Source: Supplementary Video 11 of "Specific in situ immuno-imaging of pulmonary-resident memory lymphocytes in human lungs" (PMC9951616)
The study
The authors test a clinic-ready fibre-based endomicroscope (KronoScan, with the Panoptes fibre) that records fluorescence intensity and fluorescence lifetime, for imaging antibody-labelled lymphocytes in donated human lungs ventilated outside the body.

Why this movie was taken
Unlabelled microdoses of cells were not used here; instead, fluorescent antibodies, FITC anti-CD69 (green) and PE-Dazzle anti-CD103 (red), were instilled through the fibre into the alveolar space, without washing, and the site was then imaged. CD69 and CD103 are the markers used for resident memory T cells. Four panels, left to right: green intensity, green lifetime, red intensity, red lifetime. Emission is 498-565 nm (green) and 620-764 nm (red). Intensity colour bars run 10-100; lifetime bars run 0 (blue) to 5 (red), probably ns. Lung elastin is autofluorescent in green. Printed frame numbers run 25 to 55; the system's stated rate is about 3 frames per second. Scale bar 100 µm.

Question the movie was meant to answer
After antibody delivery, what signals appear in each channel, where are they, and how do their intensity and lifetime compare with the surrounding lung?

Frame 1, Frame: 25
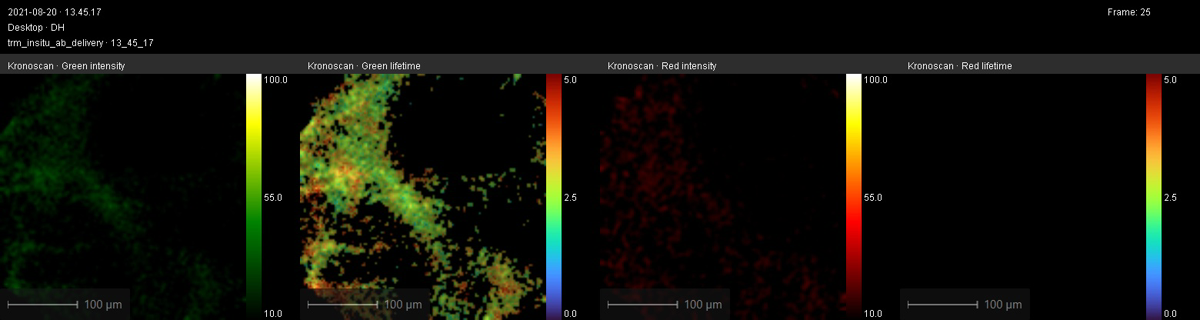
The tissue is the gas-exchanging lung: alveoli, air spaces roughly 200 µm across, separated by thin walls of epithelium, capillaries and an elastin-rich matrix that stretches and recoils with each breath. Resident memory T cells live in and along these walls. CD103 (integrin αE) pairs with β7 to bind epithelial E-cadherin [PMC5879098], while CD69 opposes the S1PR1-driven exit of T cells from tissue. Instilled antibodies should label such cells where they sit, but neither marker is exclusive to them, and without washing, free antibody can remain in the lining fluid.

At this moment the scaffold dominates. In the FITC channel, a dim, branching band borders a dark region about the size of an alveolar space, as expected for elastin autofluorescence. Its lifetime is mostly about 2.4–3.1 ns, with longer patches at the junction and near the fibre's edge; the scattered extremes in dim areas are probably photon noise. Lung imaged before any antibody, in this study's baseline movie, gives a similar value of about 2.8 ns, so little of this signal need be unbound FITC. The PE-Dazzle channel has only faint, grainy signal loosely following the same tissue, too weak to yield a lifetime map, so it probably reflects autofluorescence or background. No compact, cell-sized source stands out in either channel, so this frame gives no evidence yet of a labelled lymphocyte.

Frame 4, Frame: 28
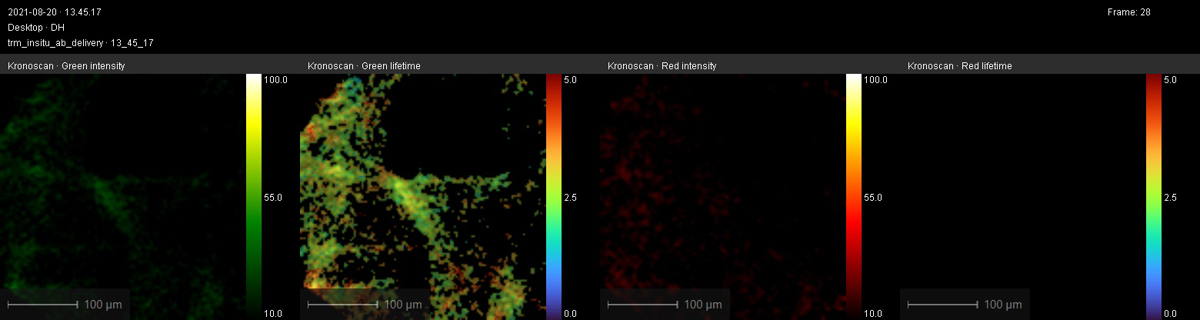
The alveolar walls shift and change shape against the fibre tip over about a second. The broad tissue beside the air space thins out and dims. The oblique strand narrows, and a fine wall sharpens along the lower edge of the air space, meeting the strand at a junction. Elastin is concentrated at such junctions and at alveolar mouths in lung generally, which fits the strand being the brightest part. Ventilation stretching the walls, or slight fibre movement changing contact and depth, could each explain this; the frames cannot separate them.

Green lifetime stays mostly about 2.4–3.1 ns as intensity falls, so the tissue probably returns fewer photons from the same fluorophores. The longer-lifetime patch at the earlier junction largely fades, so it was not a stable feature. The PE-Dazzle channel also dims slightly, still without a lifetime map. The air space stays dark, arguing against a bright pool of free antibody here, and no cell-sized source appears.

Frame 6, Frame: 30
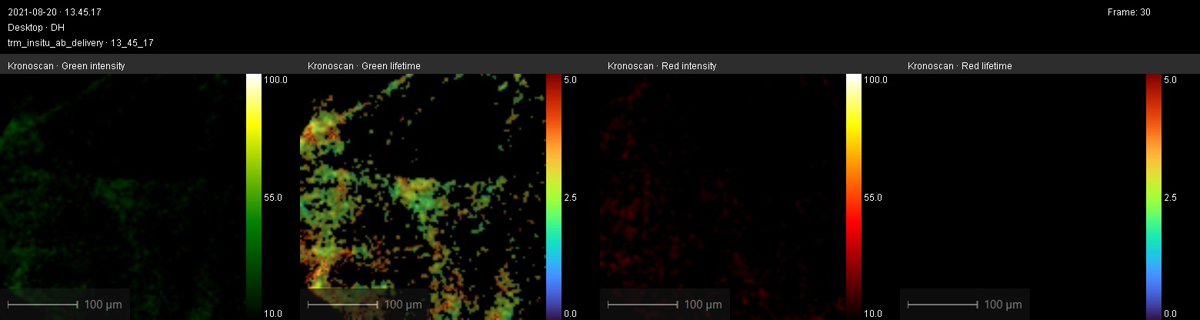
The air space opens sideways over under a second: the broad tissue beside it breaks up, leaving a patch at the fibre's edge, a lower mass, and a thin oblique wall that now closes the upper side. The junction at the lower edge of the air space stays almost in place, although its strand dims and spreads into a wedge. Simple sideways sliding of the fibre would carry everything together, so local stretching of the walls or a change in contact or depth is more likely; part of the broad tissue was probably a wall seen face-on.

Green lifetime still centres on about 2.8 ns in old and new walls alike. The edge patch averages only slightly longer, about 2.8–3 ns, with scattered values above 3.5 ns that recur over this interval. Locally retained FITC antibody is possible, but so are edge effects or mixed autofluorescence, and the patch is much wider than a lymphocyte. PE-Dazzle signal remains faint without a lifetime map, so no CD69⁺CD103⁺ cell can be identified.

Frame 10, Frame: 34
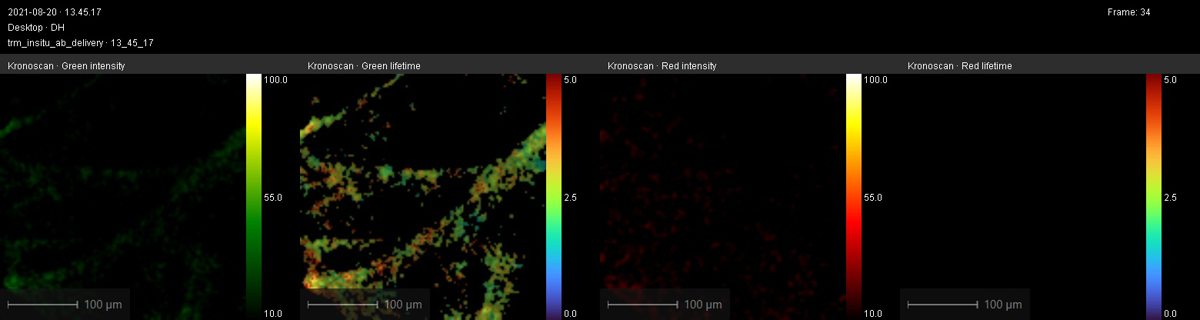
The alveolar walls hold a similar arrangement for about a second while drifting slowly, then recoil and reorganise within one to two frames. The thin wall below the air space and a fainter wall beneath it both drift together, then jump back roughly 15 µm, so the tissue layer moves as well as changing shape. A long, oblique strand comes into view, running from the tissue at the lower fibre edge up toward the far side of the air space, while the junction wedge breaks into fragments and the edge tissue thins. More likely than growth or simple sliding, a deeper or folded wall was stretched or pressed into view by ventilation or a change in fibre contact. It arrived far too fast to be cell migration.

The new strand has a FITC-channel lifetime of about 2.2–2.9 ns, within or just below that of the older walls, which fits elastin-rich tissue and gives no sign of a distinct antibody-rich structure. Longer values persist at the fibre's edge as the tissue rearranges, weakly favouring an edge effect over retained antibody. PE-Dazzle signal stays grainy and does not trace the strand, so CD103 labelling remains unsupported.

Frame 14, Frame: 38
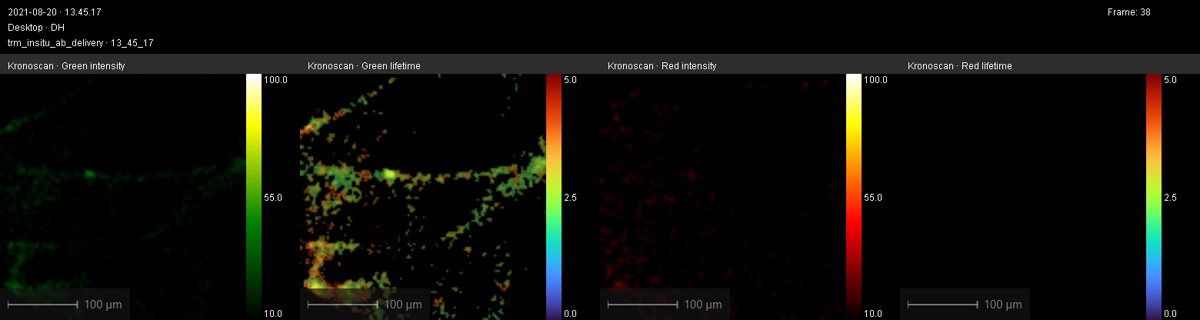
The alveolar walls lose most of the oblique strand almost as fast as it came. It breaks up within one frame, leaving its far end as a junction and a few fragments, while the wall below the air space tightens into a thin, nearly continuous line. This reversal supports a wall briefly brought into view by ventilation or changing fibre contact.

A compact source, roughly 15 µm wide, now stands out on that wall in the FITC channel. It was faint but already compact at frame 34, then roughly doubled in brightness while moving no more than about 10 µm, so it was probably brought into focus rather than newly labelled. This is the first credible cell-sized candidate: a CD69⁺ lymphocyte is possible, but so are an autofluorescent macrophage, an elastin knot or trapped antibody. Its lifetime, about 2.2–2.7 ns, overlaps the shorter end of the wall's range and cannot decide. A faint PE-Dazzle-channel speck coincides with it from frame 36 to 38, so it is probably real signal, but it yields no lifetime. Tissue autofluorescence can reach this channel too, so CD103 remains unproven.

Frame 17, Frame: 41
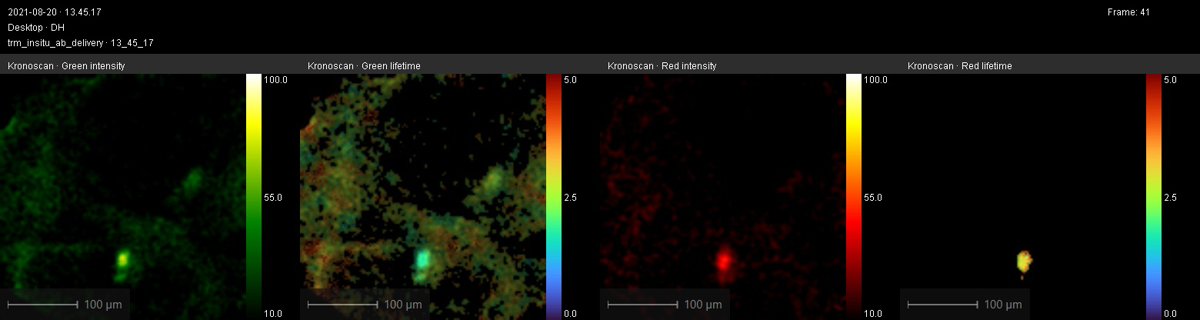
The lung tissue under the fibre is abruptly replaced by a broad mass of wall, which brings in the first strong candidate for a CD69⁺CD103⁺ cell. The thin wall holds until frame 40, when new tissue appears at the lower edge; by the next frame, a third of a second later, a compact source bright in both FITC and PE-Dazzle lies against the wall. Tissue or fibre movement probably carried it into view, since antibody binding would not appear this abruptly.

Its FITC-channel lifetime is about 1.9 ns, against roughly 2.4–3.1 ns in surrounding tissue, so this is not simply brighter elastin. Cells stained with these antibodies before instillation, in this study's other movies, have similarly short FITC lifetimes, including cells without PE-Dazzle signal, so energy transfer to PE-Dazzle is not needed; dense labelling or low pH may contribute. The PE-Dazzle channel finally yields a lifetime, about 3 ns. FITC bleed-through is an unlikely source: equally bright FITC-only cells in those movies leave almost nothing in that channel. At roughly 16 by 23 µm, the candidate appears large for one lymphocyte, but a doubly stained cell seen the same way measured about 16–21 by 24 µm, so optical blur can account for it. Touching cells, an antibody-binding macrophage or an aggregate remain possible. The earlier wall candidate, lacking both signatures, now looks more like elastin.

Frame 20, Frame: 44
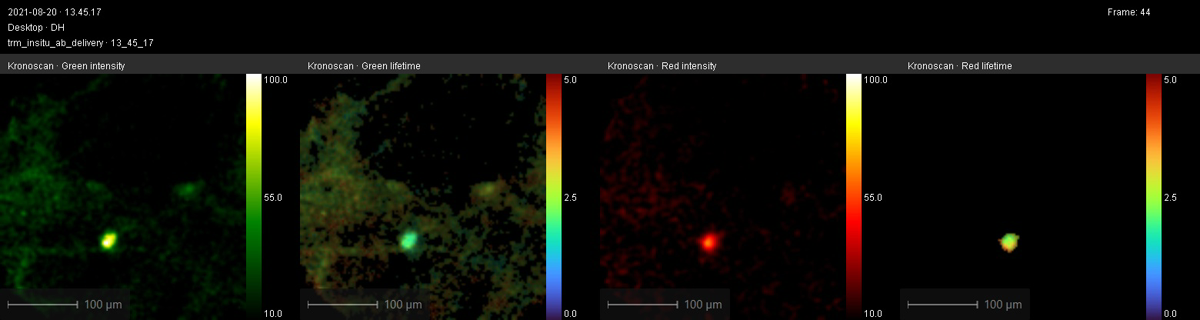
The doubly labelled candidate persists for a further second. Its core stays slightly oblong, about 17 by 24 µm, while the faint tail seen at frame 41 disappears, so the tail was probably motion blur but the shape was not. Its FITC anti-CD69 and PE-Dazzle anti-CD103 signals coincide throughout and brighten by frame 44, more likely from better focus than from new binding.

It also moves independently of some of the tissue. Between frames 43 and 44 it shifts about 25 µm, ending on the air-space side of a faint wall, while that wall and the bright junction across the field each move only a few micrometres. The faint wall is a weak reference, because it has stayed at the tip since the movie began, even when the other tissue was replaced; the junction is a better one. T cells crawl at roughly 10 µm per minute, so this is passive. A loosely held cell or aggregate carried in lining fluid fits, as does a wall at another depth being deformed.

FITC-channel lifetime holds near 1.9–2 ns, below the walls. PE-Dazzle lifetime falls unevenly from about 3 to 2.6 ns, approaching the 2–2.5 ns of a cell doubly stained before instillation. The bright wall junction keeps a tissue-like FITC-channel lifetime and yields no PE-Dazzle lifetime, so elastin alone does not explain the source. A CD69⁺CD103⁺ T cell remains possible, but not proven.

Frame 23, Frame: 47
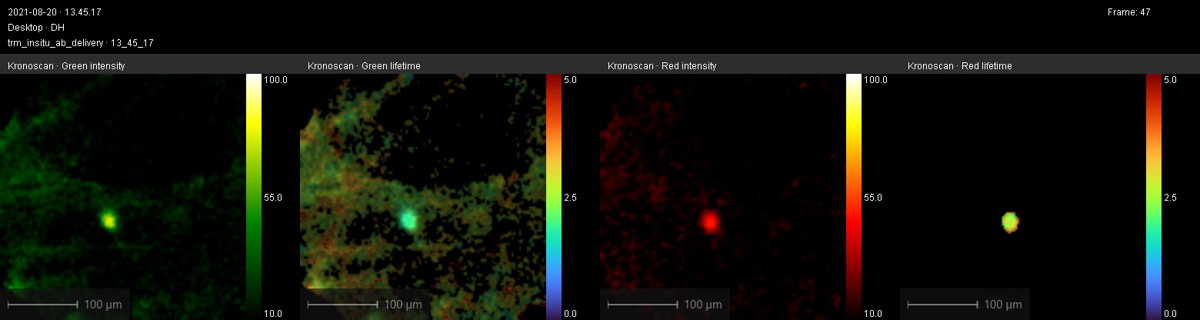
The doubly labelled candidate keeps travelling with its FITC anti-CD69 and PE-Dazzle anti-CD103 signals together. It moves roughly 30 µm away from the faint lower wall over two frames, then about 15 µm sideways in the next. The junction and the faint wall drift only a few micrometres to frame 46, and the junction does so in the opposite direction, so ventilation or lining-fluid flow is probably carrying the source locally. It ends against the margin of the broad wall, which is also changing shape; attachment to this more mobile wall now seems as plausible as a loose cell or aggregate.

The body elongates across its net path, then becomes rounder, so motion blur alone is a weaker explanation for its shape; tilting, deformation or scan distortion could contribute. Both signals dim together, more consistent with a depth change than antibody loss. FITC-channel lifetime stays near 2 ns and PE-Dazzle lifetime around 2.5 ns, close to a cell doubly stained before instillation in this study. That makes a labelled cell more likely, but does not exclude nonspecific binding. A CD69⁺CD103⁺ T cell remains unproven.

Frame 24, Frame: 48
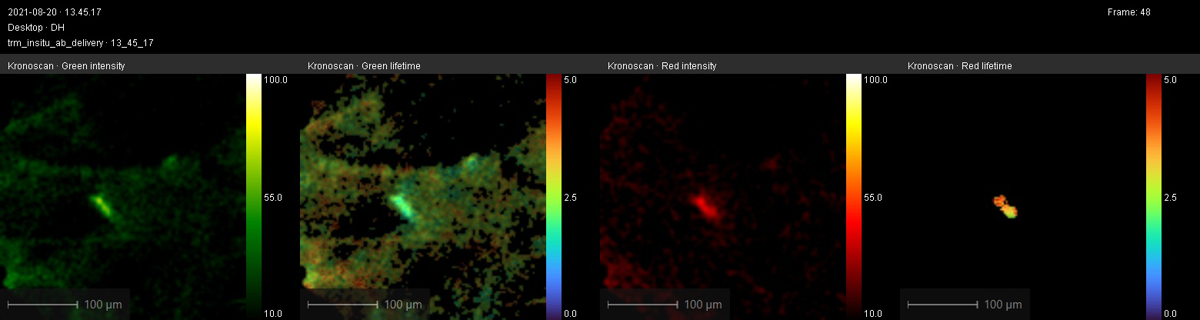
The doubly labelled candidate is abruptly drawn out as the alveolar wall recoils and reorganises around it. Within a third of a second it shifts about 25 µm and changes from a rounded body to an oblique streak roughly 35–40 µm long and 10–15 µm wide. The floor of the large air space and the wall junction jump about 30–40 µm with a shared component along the same path. The faint lower wall jumps back too, as it did near frame 34, about 4.7 s earlier; this repeat suggests a breathing cycle. A crawling T cell could not reshape and travel this fast, so the cause is probably mechanical, or movement distorting the scanned image. The streak runs only roughly along the net path, and simple blur should not make the body narrower.

The broad wall fills in on one side while an air space clears on the other, leaving the source along the wall's margin. This favours a cell or aggregate attached to a moving wall over one drifting freely, but does not prove it.

FITC anti-CD69 lifetime stays near 2–2.1 ns, still below most of the wall. PE-Dazzle anti-CD103 signal dims and its lifetime rises to about 3–4 ns, patchily, probably because of fewer photons or added background, so this is weak evidence of any molecular change.

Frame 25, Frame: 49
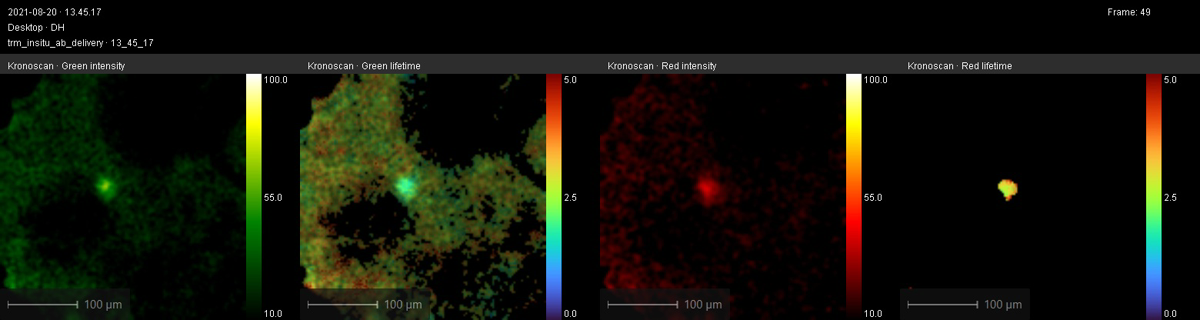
The alveolar wall sweeps across the field again, and the doubly labelled candidate moves too, but not simply with it. Within a third of a second it shifts about 27 µm, from the side of the small air space to its upper corner. The roof of that space shifts only about 13 µm the same way, the floor of the large air space hardly moves, and the wall junction slides mostly sideways. The source keeps to the margin of the small air space, so it may be attached to tissue that is itself deforming, but rigid attachment to the whole wall is not supported. Broad wall fills the region above that space; ventilation or changing fibre contact probably presses this wall face-on against the tip.

The candidate returns from a streak to a rounded body roughly 20 µm across, so the elongation was transient tilt, deformation or scan distortion, not active T-cell polarisation.

FITC anti-CD69 lifetime remains near 2 ns, distinct from the 2.4–3.1 ns wall. PE-Dazzle anti-CD103 lifetime falls back to about 3 ns although its signal is no brighter, so low photon number alone no longer explains the previous rise well; motion or mixed background may contribute. The newly exposed wall adds diffuse PE-Dazzle-channel signal without a lifetime map, probably autofluorescence or unbound antibody. Cell identity remains unproven.

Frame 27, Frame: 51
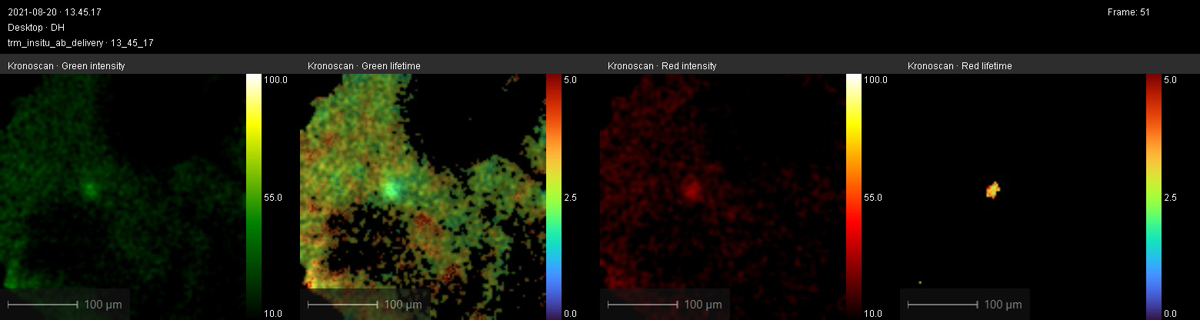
The doubly labelled candidate sinks out of best view while the alveolar wall around it broadens. It drifts about 5 µm, then more than 15 µm in the next third of a second, yet the sides of both neighbouring air spaces barely move. The source therefore slides along the tissue bridge, which further weakens the case for firm attachment to the visible wall: loose adhesion, or attachment to a wall layer at another depth, is equally plausible. The bridge thickens toward the smaller air space, so the source now lies over tissue rather than at that space's edge, probably because the wall is deforming or being pressed against the tip.

FITC anti-CD69 and PE-Dazzle anti-CD103 signals largely hold for one frame, then dim together, suggesting a depth change more than antibody loss. FITC lifetime stays near 2 ns, then edges toward the wall's value, while PE-Dazzle lifetime dips to about 2.7 ns before rising patchily above 3 ns. Fewer label photons mixed with wall background could explain both late rises. T-cell identity remains unproven.

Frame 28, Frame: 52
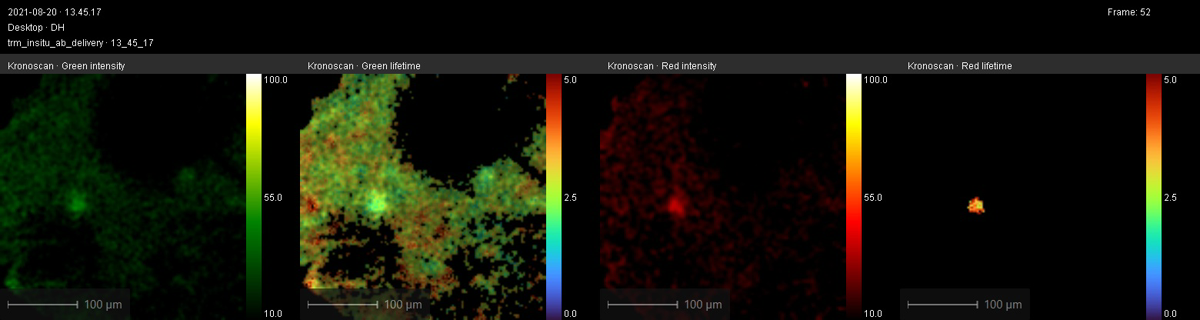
The alveolar wall carries the doubly labelled candidate with it this time. The source moves about 30 µm in a third of a second, and the margins of both neighbouring air spaces shift roughly 15–25 µm the same way, keeping it in nearly the same place on the tissue bridge. This tips the balance back toward attachment, although the small excess movement still allows slack adhesion or a different depth. Ventilation or slight fibre movement could drive the shared shift.

The long-lifetime patch at the fibre's edge stays put while tissue passes it, further favouring an edge effect over retained antibody.

FITC anti-CD69 lifetime rises to about 2.3–2.5 ns, narrowing its contrast with the wall. PE-Dazzle anti-CD103 signal recovers slightly, yet its lifetime stays patchily around 3–4 ns, so photon loss alone explains frame 51's rise less well; wall background, motion or fitting noise may contribute. Overlapping labels still do not establish a resident memory T cell.

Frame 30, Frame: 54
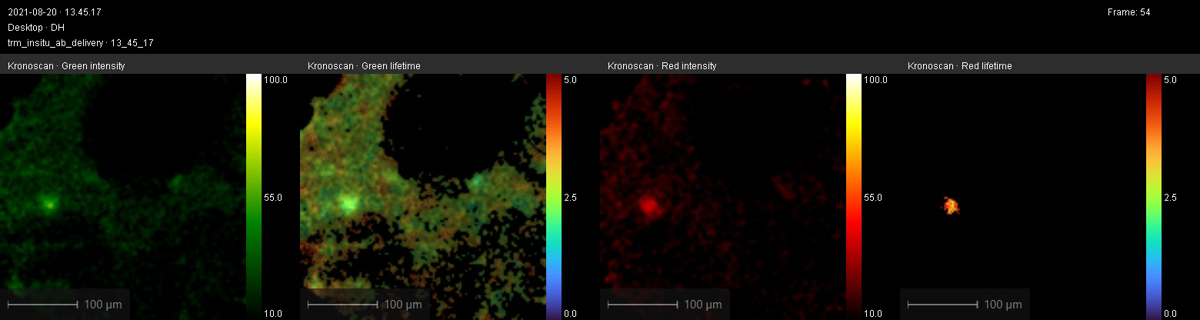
The doubly labelled candidate again outruns the tissue around it, so frame 52's swing toward firm attachment was too strong. The source travels about 25 µm and then 15 µm along the tissue bridge. The large air space's margin and the small wall junction beyond it shift the same way, but only about 15–20 µm in total. Ventilation or fibre movement could drag both, with the source loosely adherent in lining fluid or held in a wall layer that shears more at another depth.

FITC anti-CD69 and PE-Dazzle anti-CD103 signals stay coincident and recover by the end. FITC gains a bright, compact core, probably through better focus, as antibody binding would not appear this fast. FITC lifetime remains about 2.3–2.5 ns, only modestly below most of the wall, and PE-Dazzle lifetime stays about 3.6–4.3 ns. The source is now brighter than at frame 51 yet has longer lifetimes in both channels, so neither photon loss nor wall background of similar strength explains the whole rise. The source is also nearing the fibre's edge, where tissue lifetimes run somewhat longer, so position may contribute. Labelling is reproducible, but identity as a resident memory T cell remains unproven.

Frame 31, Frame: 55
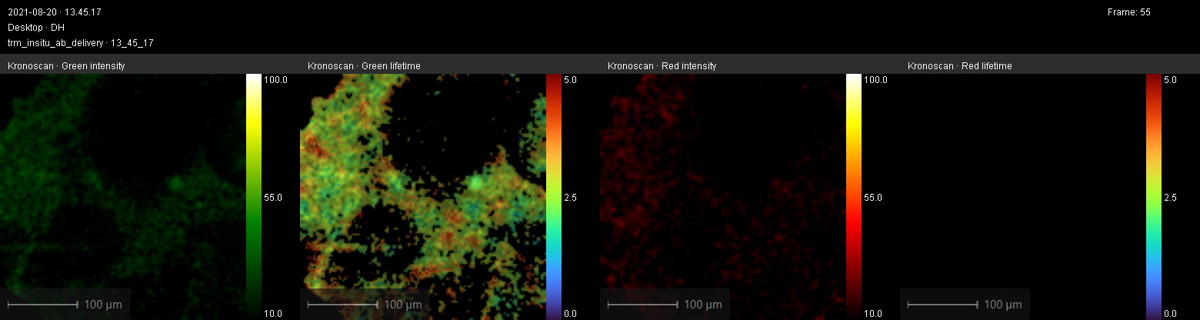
The doubly labelled candidate leaves the imaged plane within a third of a second. Its FITC anti-CD69 and PE-Dazzle anti-CD103 signals disappear together, and the PE-Dazzle lifetime map empties with them. Bleaching or antibody release should not erase both labels in one frame, so the source probably moved in depth or was dislodged. Sideways exit would need a jump of about 70 µm, larger than any seen so far.

The large air space and the nearby wall junction shift only slightly, and tissue still covers the source's last position. Beside it, the small air space under the tissue bridge, already present, widens to roughly 90 µm and its roof lifts by about 25 µm. Local wall stretching probably carried the source away, favouring loose adhesion or a mobile layer over rigid attachment to the visible wall.

The junction still shows a bright FITC-channel spot at about 2.2 ns, yet yields no PE-Dazzle lifetime. FITC lifetime alone therefore does not distinguish the late candidate from tissue; coincident labels do so better. Its identity as a resident memory T cell remains unproven.

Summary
The alveolar wall is a thin, elastic scaffold of epithelium, capillaries and elastin. Resident memory T cells can lodge there, with CD103 binding epithelial E-cadherin and CD69 opposing exit from tissue. Over about 10 s (frames 25–55, at roughly 3 frames per second), walls repeatedly stretched, folded or changed contact with the fibre. They drifted slowly and then jumped back near frames 34 and 48, about 4.7 s apart, which suggests ventilation, though two jumps cannot establish a rhythm. Until frame 40, FITC-channel signal came mainly from tissue, probably elastin, while PE-Dazzle-channel signal was faint and gave no lifetime map; one compact source on a wall, near frame 38, lacked a convincing second label.

At frame 41, moving tissue brought in one compact source bright for both labels. Its core was about 16 by 24 µm, stretched briefly at frame 48 and rounded to about 20 µm at frame 49. It sometimes moved with the walls (frames 48, 52) and sometimes moved differently from them or outran them (frames 44, 49, 51, 54), which suggests loose adhesion or a different depth. It vanished at frame 55, probably by leaving the imaged plane or being dislodged.

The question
The movie answers this partly. It clearly shows one source, on or beside alveolar wall, with coincident FITC anti-CD69 and PE-Dazzle anti-CD103 signals (frames 41–54; clearest at 44 and 47). Its FITC-channel lifetime was about 1.9–2.1 ns, rising to 2.3–2.5 ns from frame 52, against mostly 2.4–3.1 ns in surrounding tissue. Its PE-Dazzle lifetime was about 2.3–3.1 ns in most frames to 50, but 3.5 ns at frame 48 and 3.3–4 ns from frame 51; tissue was too dim there to yield a comparison. In this study's other movies, a cell doubly stained before instillation looks much the same, and FITC-only cells leave almost no PE-Dazzle-channel signal, so bleed-through is unlikely. Frames 25–34 and 55 show tissue without this source. A CD69⁺CD103⁺ T cell is therefore plausible but unproven: without isotype controls or an independent T-cell marker, a macrophage, nonspecific binding or an antibody aggregate remains possible.

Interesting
1. The source slides relative to nearby wall. This could mean loose adhesion, for example a short tether or lining-fluid drag, or simply a different depth. I am confident of the relative motion but not of its cause. Pausing ventilation, imaging at several depths, and blocking E-cadherin–CD103 binding would test this.

2. FITC lifetime at the source starts below that of tissue, then approaches it. The short value probably belongs to the bound antibody: stained cells without PE-Dazzle signal show 1.5–1.9 ns when bright, so energy transfer to PE-Dazzle is not needed, though dense labelling or acidity could contribute. Added wall background fits the rise at frame 51, but not all of the later rise, when the source was brighter again; position near the fibre's edge may add to it. The initial contrast is fairly secure, the late change is not. Moving one stained cell or bead across the fibre face would test this.

3. The source looks larger than one lymphocyte, usually nearer 7–10 µm. However, a doubly stained cell seen in lung through this system measures about 16–21 by 24 µm, while bright FITC-only cells appear nearer 11 by 13 µm, so apparent size depends on conditions and does not exclude a single lymphocyte. It could still be a macrophage, touching cells or an aggregate. Imaging size-calibrated beads, then sampling the same site for CD3, CD8 and macrophage staining, would help decide.

